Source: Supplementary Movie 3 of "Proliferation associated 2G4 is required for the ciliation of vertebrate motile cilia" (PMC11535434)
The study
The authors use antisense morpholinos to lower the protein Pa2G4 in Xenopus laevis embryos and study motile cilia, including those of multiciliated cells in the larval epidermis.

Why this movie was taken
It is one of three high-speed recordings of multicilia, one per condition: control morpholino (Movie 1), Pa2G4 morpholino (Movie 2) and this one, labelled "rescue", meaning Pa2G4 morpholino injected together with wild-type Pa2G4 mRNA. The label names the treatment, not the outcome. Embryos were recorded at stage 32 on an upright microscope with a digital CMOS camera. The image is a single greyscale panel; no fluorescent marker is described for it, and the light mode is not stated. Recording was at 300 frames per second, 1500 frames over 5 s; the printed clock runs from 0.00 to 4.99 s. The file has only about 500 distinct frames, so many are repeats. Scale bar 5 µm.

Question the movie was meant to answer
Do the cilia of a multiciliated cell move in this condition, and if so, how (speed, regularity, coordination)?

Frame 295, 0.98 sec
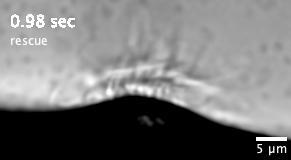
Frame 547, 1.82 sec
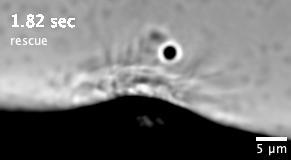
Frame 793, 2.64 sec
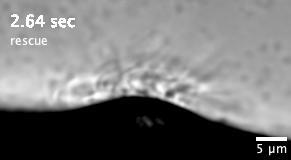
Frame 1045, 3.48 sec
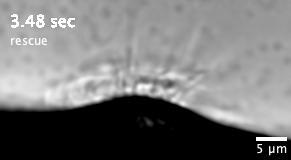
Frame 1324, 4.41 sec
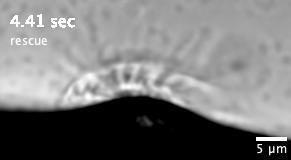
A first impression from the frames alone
A particle crosses the recovery layer against the visible motion of the cilia around it. Seen: a small particle, dark on the gentler flank at 2.28 s and near the steeper side of the crown at 2.42 s, passes through the tuft toward the steeper flank. At its height the folded cilia mostly slide the other way. Known: recovery strokes stay close to the wall, where they move little net fluid. Inference: less visible extending shafts may dominate transport even inside the tuft, by sweeping fluid or by pushing the particle directly. If general, what the layer appears to do would be a poor guide to flow at that depth. It is one particle, and it may lie beside rather than among the cilia in the viewing direction.

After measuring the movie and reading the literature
Debris crosses beating cilia against their visible slide
On one frog embryo skin cell, one drifting particle crosses the picture of the folded, returning cilia in the power-stroke direction while most of the visible texture at its height slides the other way; net pumping would give this, but the particle's depth, and so whether it was among the cilia, is not known.

Two limits come first. A single-focus view cannot say whether the particle was among the cilia or beside them, and the test of direct pushing found no link between its steps and rightward strokes near it (three height bands, rho 0.09-0.28, p 0.19 or more; n = 23).

A multiciliated skin cell pumps water by a fast extended power stroke and a folded return near the surface. In this rescue movie the folded layer fills the image and slides left: -5 to -8 px per decoded frame on the gentle flank and crown, growing about linearly with lag. The steep flank is less clear, with near-equal correlation at zero shift close to the surface. Rightward strokes show higher up, from 4.5 um on the steep flank but only near 7-8 um elsewhere.

The reported particle is real. It drifts in from the left, crosses the tuft's image at 1.8-4.0 um, rises to 5-6 um from frame 730, then drops to the flank, moves back a little and rests there. Every step from 691 to 739 is rightward. With it masked, the surrounding texture goes left in 9 of 12 steps up to 727; at 730, higher up, the texture goes with it. The observation stands, in projection, for this one passage.

Other dark objects give mixed support. Two go right from the crown (82-97, 775-790), one is nearly still (835-847), and two go left: an ambiguous patch (1294-1309) and an automatic track not inspected (577-595). That is 3 of 6 rightward, including the main particle. Loosely detected tracks of three or more frames go left more often than right, 5 against 3 of 11. Larger matter above the layer goes right.

The interpretation is partly supported. The direction agrees with net pumping by the power stroke, which is expected; the cause was not tested, and a general current beside the tuft explains the track as well.

The control movie shares the leftward low layer, except close to the surface, and the rightward high strokes; the morphant's cilia barely move. Neither has a comparable particle, so the passage is untested elsewhere.

The source paper reports beating only; Fig. 2d, its one panel on this experiment, marks no particle. The nearest experiment I opened tracked beads above nasal cilia; the nearest model put tracers within the layer. What is left as new is one frog-skin particle compared with texture at its own height, without depth. It is a modest illustration that visible texture need not be flow; depth-resolved beads would decide.

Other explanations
1. Particle in front of or behind the tuft in the general current (0.5 or slightly more). For: broad image (FWHM mostly 1.7-3.2 um, fits disturbed by cilia), no stroke lock. Against, weakly: it ends touching the silhouette, but the embryo is nearly flat in depth so this does not fix the plane; B and C look sharper in most frames (FWHM about 1.1-2.2 um), but their depth is unknown too.
2. Direct pushing by shafts (0.15; can coexist). For: dark shafts touch it in projection at 715, 724, 727 and it rises as it speeds up. Against: no step lock in any band.
3. Sampling artefact reversing the layer direction (<0.05): lags 1-3 grow about linearly.
4. Shadow or bundle of cilia instead of a particle (<0.05 for this one): a blob before and after the tuft. More possible for B, C and D, which first appear at the crown, and for the two leftward objects.
5. Drift (<0.02): silhouette row 109-111 in 499 of 500 frames; one frame gave an outlying reading of 49 that was not examined.

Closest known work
Nearest experiment opened: PMC5510807 (passages), 195 micro-beads beside human nasal ciliated edges. Same: side view, beads report pumping. Differs: beads above the cilia, airway, no comparison with folded-layer motion.
Nearest idea opened: PMC5845650, simulated tracers seeded inside the periciliary layer; strongest mixing there, recovery counter-flow from almost null to almost as strong as the stroke flow depending on the wave. Differs: model, two fluids.
PMC12779159 (opened): rod model, speed rises from zero at the wall to a peak near the tips, some waves reverse flow.
PMC3304323 (opened): tracer round one artificial cilium, oscillation plus net drift, recovery near the surface makes little backward flow; the example lies above the tip.
PMC6678682 (opened): review; low recovery reduces reverse propulsion; cites Matsui 1998 (not opened, a lead only).
Left as new: one particle compared with locally measured cilia texture on Xenopus epidermis, without depth. No such report was found in the searches, which cover open papers only.

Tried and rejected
Phase lock of steps to rightward shafts: none in three height bands. Depth from blur: widths scatter with cilia shadows and fits failed at 730 and 733, so no depth. Automatic follow of the 1375-1470 particle jumped into the folded layer; frames show the blob passing above it to the right, so that track was discarded. Loose-threshold tracks are mixed and, at >=3 frames, more often leftward (5 against 3 of 11); they include cilia shadows, but this was not sorted track by track. Leftward track 577-595 was not viewed; patch 1294-1309 stays ambiguous. Beat frequency: spectrum broad, none claimed. Darkness minima in the other movies are not evidence of particles, as cilia give them too.

